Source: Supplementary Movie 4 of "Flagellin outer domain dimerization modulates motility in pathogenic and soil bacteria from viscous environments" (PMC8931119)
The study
The authors solve cryo-EM structures of flagellar filaments from several soil and intestinal bacteria, including Achromobacter and pathogenic E. coli, and use light microscopy to study how the filaments' outer domains relate to filament shape and swimming.

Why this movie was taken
It is one of a set of movies of labelled flagellar filaments on live bacteria; companion movies show wild-type E. coli O157:H7 and a flagellin mutant of it. Here the bacterium is Achromobacter sp. MFA1 R4, with no mutation or treatment described. Live cells were labelled with Alexa Fluor 546 NHS ester, a protein-reactive dye, to make the flagellar filaments visible, then diluted in LB with or without Tween. Single grey-scale panel, laser scanning confocal, 40x water objective; brighter means more dye signal. One frame every 240 ms, 100 frames, about 24 s. No scale bar or clock; the original images were about 0.1 µm per pixel, so this small crop would be roughly 8 by 6 µm if not rescaled.

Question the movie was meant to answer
What shapes do the rotating flagellar filaments take, and do those shapes change or persist over time?

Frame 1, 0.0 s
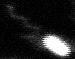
A single Achromobacter cell carries at least one flagellar filament, a passive helical propeller made of thousands of flagellin subunits. In flagellated bacteria generally, an ion-driven motor in the envelope turns the filament through a flexible hook. The flagellin core can switch between supercoiled forms when torque, load or rotation direction changes. Outer domains project from that core, and contacts between them could plausibly stiffen the filament or bias it toward one waveform, so the movie asks whether the shape persists or switches under rotation.

The NHS ester reacts with exposed amines on any surface protein, so the cell body saturates as a short rod while the far thinner filament is only just visible. In this frame the filament trails from near one pole, roughly along the cell's long axis, and extends beyond the body for more than a cell length. Its stepped path, with about two or three bends, fits a projected helix rather than a straight or tightly coiled form. A fainter streak near the same pole may be a second filament or part of the same one out of focus. Rotation cannot be judged yet: the smearing could come from rotation, but line-by-line scanning and weak signal also blur the filament.

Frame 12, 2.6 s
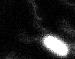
The cell holds its place and orientation while its long filament swings about its base, so the body is probably stuck to the glass and the flexible hook lets the filament pivot. The filament starts near the cell's long axis, dips to one side at about 1.4 s, returns by 1.7 s, then swings steeply the other way by 2.4–2.6 s. Through most of these swings it keeps a similar stepped waveform, suggesting a stiff helix that moves as a unit. The outer part looks straighter at 2.6 s, but tilt or scanning during movement could cause that, so it is not evidence of a supercoil switch.

The faint streak now looks more like a second, shorter filament, because it recurs separately at its own angle. Another filament stands out from the cell's flank as a bent strand at 1.2 and 1.7 s, so the cell probably has several unbundled filaments. Motor torque, drag or Brownian motion could drive the swinging; 240 ms sampling is probably too slow to follow individual turns.

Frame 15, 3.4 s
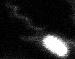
The long filament pivots back toward the cell's long axis as a unit and keeps its helical shape, as expected if the flagellin tube is stiff and most of the bending occurs at the hook. It stays steep through 2.9 s, tilts slightly by 3.1 s, and makes most of a roughly 30° return by 3.4 s. The body stays fixed. The outer part that looked straight at 2.6 s shows clear steps again by 3.1 s, and the bends at 3.1 and 3.4 s have similar spacing, just under 2 µm if the crop is not rescaled. This favours a persistent waveform seen at changing tilt and phase, though a brief supercoil switch between frames cannot be excluded.

The shorter filament at the same pole changes angle and fades unevenly while the long one swings, so the two are not moving as a bundle. Diffuse signal beside the flank shifts in every frame, probably from another filament moving in and out of focus. Neither motor direction nor speed can be read from these movements.

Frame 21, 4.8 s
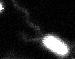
The long filament keeps its helical form through another fast swing, which strengthens the case for a stiff propeller pivoting at a flexible hook. It lies a little above 40° to the horizontal at 3.6 and 3.8 s, drops about 15–20° at 4.1 s, is steeper than before by 4.3 s and stays there to 4.8 s. Its bends lie about 1.4–1.8 µm apart until 4.3 s and slightly over 2 µm at 4.6 and 4.8 s (if the crop is not rescaled), while the sideways swing of the wave stays near 0.2 µm. A supercoil switch would normally change both, so tilt or rotation during line scanning explains the spacing more simply. The bends also sit at different places along the filament, as expected if rotation changes the phase of a fixed helix, though individual turns remain unresolved.

The second polar filament moves independently and turns sharply near its outer end at 4.8 s, so it is probably helical too and may only look short because part lies out of focus. Thin streaks from the flank at 3.6, 4.1 and 4.3 s, at different angles, strengthen the case for a flank filament. A very bright object, probably another cell body, enters at 4.6 s; whether it swims or drifts is unclear.

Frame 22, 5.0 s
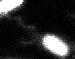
A second cell sweeps past the attached one, and the long filament swings away from it without losing its waveform. The newcomer's visible edge advances about 2 µm in one frame (if the crop is not rescaled), far more than Brownian motion usually moves a bacterium in 240 ms. It is therefore probably swimming or carried by flow, and one step cannot separate these.

The attached body stays put while its long filament drops 20–25° toward the horizontal. Flow from the passing cell or direct contact could have pushed it, but it made a nearly as large drop at 4.1 s before any neighbour appeared, so no push is needed. Its alternating shallow and steep segments still repeat about every 2 µm, although its outer end now lies against the neighbour's glare, where a filament of that cell could be mistaken for it.

The second polar filament breaks into flat streaks and its sharp outer turn is no longer visible; movement during line scanning could cause this, so it is not evidence of a shape switch.

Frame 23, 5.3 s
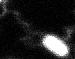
The long filament keeps its helical form as the neighbouring cell leaves, so a close encounter produced no lasting change of supercoil. Without most of the neighbour's glare, two to three steps can be followed from the attached cell's pole outward, roughly 1.6–1.9 µm apart (if the crop is not rescaled). The filament has risen by roughly 10–15°, a partial return that could be recovery from a push but falls within its earlier unprompted swings.

The neighbour has withdrawn almost entirely within 240 ms, leaving a curved strand near its exit. This is probably its own trailing flagellum, which would fit swimming, but the long filament's tip lies close enough to be confused with it, and flow remains possible.

On the attached cell's far flank, a curved strand now stands out more clearly, strengthening the case for a flank filament that is itself helical. The second polar filament remains fragmented and has shifted again, so its shape cannot be read.

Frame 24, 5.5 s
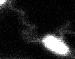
The long filament swings steeper again by about 10° and keeps its helical form, further evidence of a stiff propeller pivoting at its base. Two successive bends have moved together, still just under 2 µm apart (if the crop is not rescaled), as expected from tilt plus a change in rotational phase, with no sign of a supercoil switch.

The neighbouring cell has not simply left: more of its body is back at the edge of view, advancing about half a micrometre. It may have reversed or be wobbling nearby, so the earlier reading of a departing cell was premature. The curved strand beside it is now lost in its glare, leaving its origin unresolved.

On the attached cell, the flank strand has swung toward mid-body and now leans outward beside a flat streak. This supports a mobile flank filament, with the flatness probably from movement during line scanning. The second polar filament shows a similar streak reaching the pole, consistent with a polar attachment, but its waveform is unreadable.

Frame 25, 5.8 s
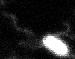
The long filament swings back toward the horizontal by about 10–15° and keeps its stepped helical form while the attached body stays in place. Without the neighbour's glare, its outer part shows a shallow segment, a steep segment and another shallow one, a clear waveform extending well beyond the pole. Matching bends now lie slightly over 2 µm apart (if the crop is not rescaled), a little more than before. The helix probably lies flatter in the focal plane or was stretched by movement during scanning; one such measurement does not show a supercoil switch. Its signal fades near the pole, probably where the filament leaves focus.

The neighbouring cell withdraws again, leaving only a faint smear at the edge. Its repeated in-and-out movement fits wobbling or reversals better than steady flow, though it could also be leaving the focal plane.

The attached cell's flank filament now bends sharply back at its outer end, supporting a helical shape. The second polar filament is a diffuse patch with no readable waveform.

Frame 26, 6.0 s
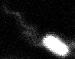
The long filament swings about 10° steeper again and stays helical, while the attached body holds its place. Its outer half now shows a steep tip, a shallow segment and another steep segment in sequence. Corresponding bends lie a little over 2 µm apart (if the crop is not rescaled), close to the 5.8 s value. The repeat slightly weakens a one-frame scanning stretch as the cause, but changing tilt still explains it more simply than a supercoil switch.

The second polar filament has probably swung up beside the long one: the diffuse patch that lay below it now meets its inner part, with faint signal running back to the pole. The two may be overlapping or briefly touching, but one blurred frame does not show a bundle.

The curved flank filament is gone from its earlier position, and diffuse signal now appears beside the far pole. It may have pivoted there, though a separate filament coming into focus is possible. The neighbouring cell's smear is no longer visible.

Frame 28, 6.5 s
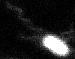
The long filament and the second polar filament separate again, so the overlap at 6.0 s was a brief crossing and not a lasting bundle. By 6.2 s the long filament has swung roughly 10–15° toward the horizontal, and at 6.5 s it runs to one side of the pole while the second filament reaches the pole lower down as broken, flat streaks. The body stays fixed.

The long filament remains helical, now with three steps and bends about 1.5–1.7 µm apart (if the crop is not rescaled), closer than the 2 µm or so at 6.0 s. The change back within half a second weakens any case for a lasting stretch. Tilt may contribute, but so may rotation during line scanning, which can compress or stretch the apparent wave; a brief supercoil change cannot be excluded.

On the flank, a thin filament reappears by 6.5 s, rising from the body and then turning sharply outward. It is probably the earlier flank filament back in focus, and its bends fit a helix.

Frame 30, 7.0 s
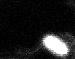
The long filament leaves the focal plane or swings far out of its usual range, so its waveform can no longer be tracked. It is already missing from its path at 6.7 s, while the attached body barely moves. Pivoting at the hook is the likeliest reason, but one brief disappearance cannot rule out shearing or detachment.

By 7.0 s a thin filament leaves the same pole on the opposite side of the cell axis from the lost one. The second polar filament is the simpler candidate, since its flat streak at 6.7 s would need to drop only about 30°; the long filament would have had to swing roughly 70°. This strand runs steeply from the pole, then curves shallow into a diffuse patch. That fits part of one helical turn, but it is too short to give a wavelength.

The flank filament also changes from a long streak to a small bent patch, probably by tilting or rotating. None of these changes shows a supercoil switch.

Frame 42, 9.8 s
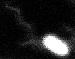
The long filament probably swings far beyond its usual range and returns still helical, which weighs against the shearing that remained possible at 6.7 s. At 7.4 and 7.7 s no polar filament shows on its usual side, but signal appears against the opposite flank, where a filament may have pivoted out of the field. A bright arc leaves the pole toward that side at 8.2 s, and two strands diverge from the pole at 8.4 s. At 8.6 s a long stepped filament runs from the pole to the field edge only 10–15° above the horizontal, as low as the long filament lay at 1.4 s and probably the same one. It is lost again at 8.9 and 9.1 s, when only stray strands lie on the opposite side. It is back by 9.4 s and swings about 20° steeper by 9.8 s.

Bends lie roughly 1.7–2.1 µm apart at 8.6 s and from 9.4 to 9.8 s (if the crop is not rescaled), within the earlier range. No lasting supercoil switch is apparent, although a temporary one while it was out of view would be missed. The strands at 8.2 and 8.4 s leave the 7.0 s identification less certain, since either polar filament could have swung below the axis. By 9.8 s the second polar filament is bent and separate, so no bundle has formed. The flank filament shows clear steps at 7.9 s and changes angle afterwards, supporting a mobile helix there too.

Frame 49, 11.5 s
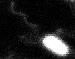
The long filament stays helical through its longest steady view so far, holding within about 10° of one direction while its steps change place. This favours changing rotational phase of a stable helix, with little pivoting at the hook, although individual turns are still not resolved. At 10.3, 10.6 and 11.3 s its steps can be followed almost to the pole, strengthening the case that it belongs to this cell. Corresponding bends lie about 2.1 µm apart until 10.1 s, then mostly 1.6–1.8 µm to 11.5 s (if the crop is not rescaled). That is within the earlier range, so tilt or scanning during rotation remains likelier than a supercoil switch.

The second polar filament stays separate, forming a bent strand at 11.3 s and breaking into flat streaks by 11.5 s, so again no bundle forms. The flank filament projects briefly at 10.1 s and returns as a diffuse patch at 11.5 s. A stepped strand near the field edge at 10.3 s, followed by bright signal there, probably belongs to a neighbouring cell.

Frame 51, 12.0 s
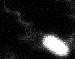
The long filament extends its steady spell, holding its direction within a few degrees while the attached body stays put, so what changes is mainly where its steps lie. A stiff helix cannot slide along its own axis while anchored at its base, so the moving steps point to rotation about that axis with little pivoting at the hook. At 11.8 s it can be followed almost to the pole, again linking it to this cell. Its inner part looks smoother and straighter there, but clear steps return by 12.0 s. Rotational phase or motion during scanning could smooth them, and nothing lasting suggests a supercoil switch. Bend spacing at 12.0 s varies from about 1.5 to 2.2 µm (if the crop is not rescaled), spanning the earlier range.

The second polar filament gives one of its clearest views at 11.8 s: it curves down from the pole and back up, consistent with part of a helical turn. It then rises and breaks into flat streaks by 12.0 s. Faint signal reaches toward the long filament's inner part, possibly a crossing, but too blurred to show contact or bundling.

The flank filament's signal moves from mid-body toward the far pole by 11.8 s and stays there as streaks, probably by pivoting at its base.

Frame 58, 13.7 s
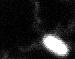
The long filament ends its steady spell and pivots into one of its steepest positions while staying helical, so torque or drag still seems to move a stiff propeller around a compliant base. It lies near 40–45° to the horizontal at 12.2 s, swings up by about 30° in one frame, falls back by 13.0 s, jumps up again by about 25° at 13.2 s and is nearly vertical by 13.7 s. Bends repeat about every 1.6–1.7 µm at 12.2 and 13.0 s, as little as 1.2–1.4 µm at 13.2 s, and about 1.8–2.0 µm at 12.5 and 13.4 s (if the crop is not rescaled). The close spacing at 13.2 s lasts one frame and comes during a fast swing, so tilt and rotation during scanning explain it more simply than a supercoil switch, though a very brief switch cannot be excluded.

The second polar filament moves the other way at 12.5 s, traced clearly to the pole tip as it curves below the long one. It rises by 13.4 s and drops again by 13.7 s, so the possible crossing at 12.0 s formed no bundle. The long filament converges on the pole's shoulder instead, suggesting that each has its own motor. The flank filament is mostly diffuse signal.

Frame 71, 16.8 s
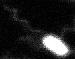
The long filament keeps one waveform through more swings, and now returns to almost the same projected shape. It drops from nearly vertical to about 25–30° above the horizontal by 14.2 s, then rises to about 45°. Its steps at 14.6 and 15.8 s nearly superimpose, as do those at 15.4 and 16.8 s, with a steep swing at 16.3 s between. A stable helix seen at repeating tilt and phase explains this most simply. Bends mostly lie 1.6–2.1 µm apart (if the crop is not rescaled), within the earlier range, though brief switches between views could be missed.

The flank filament gives its best sequence yet, rising from nearly the same mid-body site at 14.2, 14.6, 15.4 and 16.8 s while its bends and angle change. This favours one helical filament on a side motor fixed in the envelope, fitting the peritrichous flagella described in other Achromobacter.

The second polar filament blurs near the long one at 14.2 s but is separate by 14.6 s, so still no lasting bundle forms.

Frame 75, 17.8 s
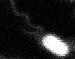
The long filament keeps its helical form while pivoting within about 10°, as expected of a stiff flagellin tube turning on a flexible hook. It rises slightly by 17.0 s, drops toward the horizontal at 17.3 s, then climbs again by 17.8 s, when it gives one of its cleanest views, with shallow and steep segments alternating until it leaves the field. Matching bends lie roughly 1.7–2.3 µm apart (if the crop is not rescaled) and vary back and forth, so changing tilt and rotational phase remain likelier than a supercoil switch.

The second polar filament forms a shallow arc reaching the pole at 17.0 s, blurs, then has swung up by about 25–30° at 17.8 s. The two filaments converge near the pole but diverge farther out, so they still form no bundle.

The flank filament's signal alternates between its mid-body site and the far pole, returning to the flank at 17.3 s. One pivoting filament fits this, but a second one near that pole remains possible.

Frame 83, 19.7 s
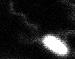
The long filament again keeps its helical form through a large pivot, returning to almost the same projected shape on either side of it. Its steps at 18.0 and 19.0 s nearly superimpose, although at 18.7 s it had fallen to about 15° above the horizontal. A stiff helix on a compliant hook explains this better than a switch of waveform and back. At 19.7 s the profile resembles that at 17.8 s, shifted about 0.3 µm outward, as rotation to a different phase would produce. Bends lie roughly 1.4–2.2 µm apart (if the crop is not rescaled), still varying back and forth.

The second polar filament drops below the long one by 18.0 s, then blurs into its inner part at 18.5 s. They separate again by 18.7 s, so this is probably another crossing in projection.

The flank filament fades near the far pole, then reappears at 19.7 s as a bent strand leaning outward from mid-body, which again favours a pivoting side filament. Diffuse signal beyond it could belong to a neighbouring cell.

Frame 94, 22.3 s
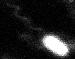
The long filament keeps its helical form while its pivoting quiets, holding within roughly 10° of one direction and stepping outward from the attached cell almost to the field edge. Its profiles at 19.7 and 21.4 s nearly superimpose, as do those at 20.6 and 22.3 s, where the shallow and steep segments sit at different places. A stable helix returning to similar rotational phases explains this best. Slow turning, passive rocking or periodic sampling of a fast motor would all fit, so speed remains unreadable. At 20.2 s the steps look smoother, but they return by 20.6 s. Bends at 22.3 s lie about 1.6–2.2 µm apart (if the crop is not rescaled), giving no sign of a lasting supercoil switch.

The second polar filament stays separate below the long one, as an arc reaching toward the pole at 20.2 and 21.4 s and a diffuse patch by 22.3 s, so no bundle forms. The flank filament rises from mid-body at 20.2 s, then its signal shifts between the flank and far pole, probably by pivoting.

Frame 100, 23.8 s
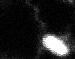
The long filament ends its quieter spell with another large pivot and stays helical, as a stiff flagellin tube on a compliant hook would. It varies by 10–15° until 23.0 s, swings up by about 30° to nearly vertical in one frame, then falls back to 55–60° by 23.8 s. Its steps look less regular at the steepest point, but are clear again by 23.8 s. Bends lie roughly 1.7–2.3 µm apart in the clear views from 22.6 s onward (if the crop is not rescaled), so over the whole movie no lasting supercoil switch is visible, though brief ones could be missed.

The second polar filament curves from the pole at 23.0 s and straightens into a streak at 23.3 s. At 23.8 s a strand points steeply to the other side of the cell axis, probably this filament swung down. Because the long one is visible at the same time, this supports the simpler reading of the similar strand at 7.0 s, although an additional filament is possible. The flank filament is only diffuse signal.

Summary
A flagellar filament is a passive helix of flagellin, normally turned by an envelope motor through a flexible hook that acts as a universal joint (PMC9133114). Here one Achromobacter cell, probably stuck to the glass, stays in place for 24 s while its filaments move. A long filament near one pole shows the same stepped, helical form from 0.0 s and pivots about its base, often by 15–30° between frames. A neighbouring cell sweeps past at 4.6–5.8 s without lastingly changing that form. The long filament is lost from its usual side at 6.7 s. A long stepped filament, probably the same one, reappears briefly at 8.6 s and is back for good by 9.4 s, so a far swing or tilt explains the loss better than shearing. It holds its direction within a few degrees at about 10–12 s, swings to nearly vertical by 13.7 s, is fairly quiet again at about 20–22 s, and swings steeply before 23.8 s. A second polar filament and at least one probable flank filament move separately, and no lasting bundle forms. Stiff helices on compliant hooks explain this best, but what drives the pivoting, whether motor torque, drag or Brownian motion, cannot be separated.

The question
The movie answers partly. The long filament looks like an open helix, neither straight nor tightly coiled. Its bends mostly lie 1.5–2.2 µm apart, typically about 1.7 µm, and its sideways amplitude stays near 0.2 µm (if the crop is not rescaled). That form persists in most views where it can be traced, including 0.0, 5.3 and 23.8 s; it is less regular at 13.7 s. In E. coli, electron microscopy gave the normal form a radius of about 0.2 µm and a pitch of 2.5–3 µm, and the curly form about 0.14 and 1.3 µm (PMC7522084). The steady amplitude here is nearer the normal form, although tilt and line scanning distort the spacing. Near-matching profiles at 14.6 and 15.8 s, and at 20.6 and 22.3 s, support one stable waveform. The steps take up every phase along the filament, with no regular order from frame to frame, even when its direction is steady. This points to turning about its own axis, but speed and direction are not resolved. Brief switches could be missed, and 6.7–9.4 s is largely untracked. A companion movie of a swimming E. coli O157:H7 cell is annotated with several waveforms within about 6 s. That contrast is suggestive, but this cell is attached and of another species, so it cannot show what the outer domains contribute.

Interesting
First, the polar and flank filaments stay unbundled. Body attachment, stalled motors, labelling or a stiff, outer-domain-rich surface could each prevent bundling. I am fairly sure bundling is absent here, but unsure why. High-speed imaging of free-swimming cells, with and without outer domains, would test this.

Second, the long filament alternates wide pivoting with quieter spells, the steadiest at about 10–12 s and a looser one at about 20–22 s. This could reflect motor torque, passive rocking or hook compliance; in E. coli the hook stiffens when twisted harder (PMC9133114). During both spells its steps keep changing place, so it probably keeps turning while it pivots little. I am confident of the swings but not of their cause. Imaging at hundreds of frames per second, before and after collapsing the ion gradient, would separate active from passive motion; hook mutants would test compliance.

Third, the long filament kept its waveform after a neighbour passed close by at 4.6–5.8 s, which might reflect resistance to external load. Confidence is low: contact was not visible, and it had made similar swings before. Controlled flow or optical-trap pulling on wild-type and outer-domain-deleted filaments would measure the switching threshold.

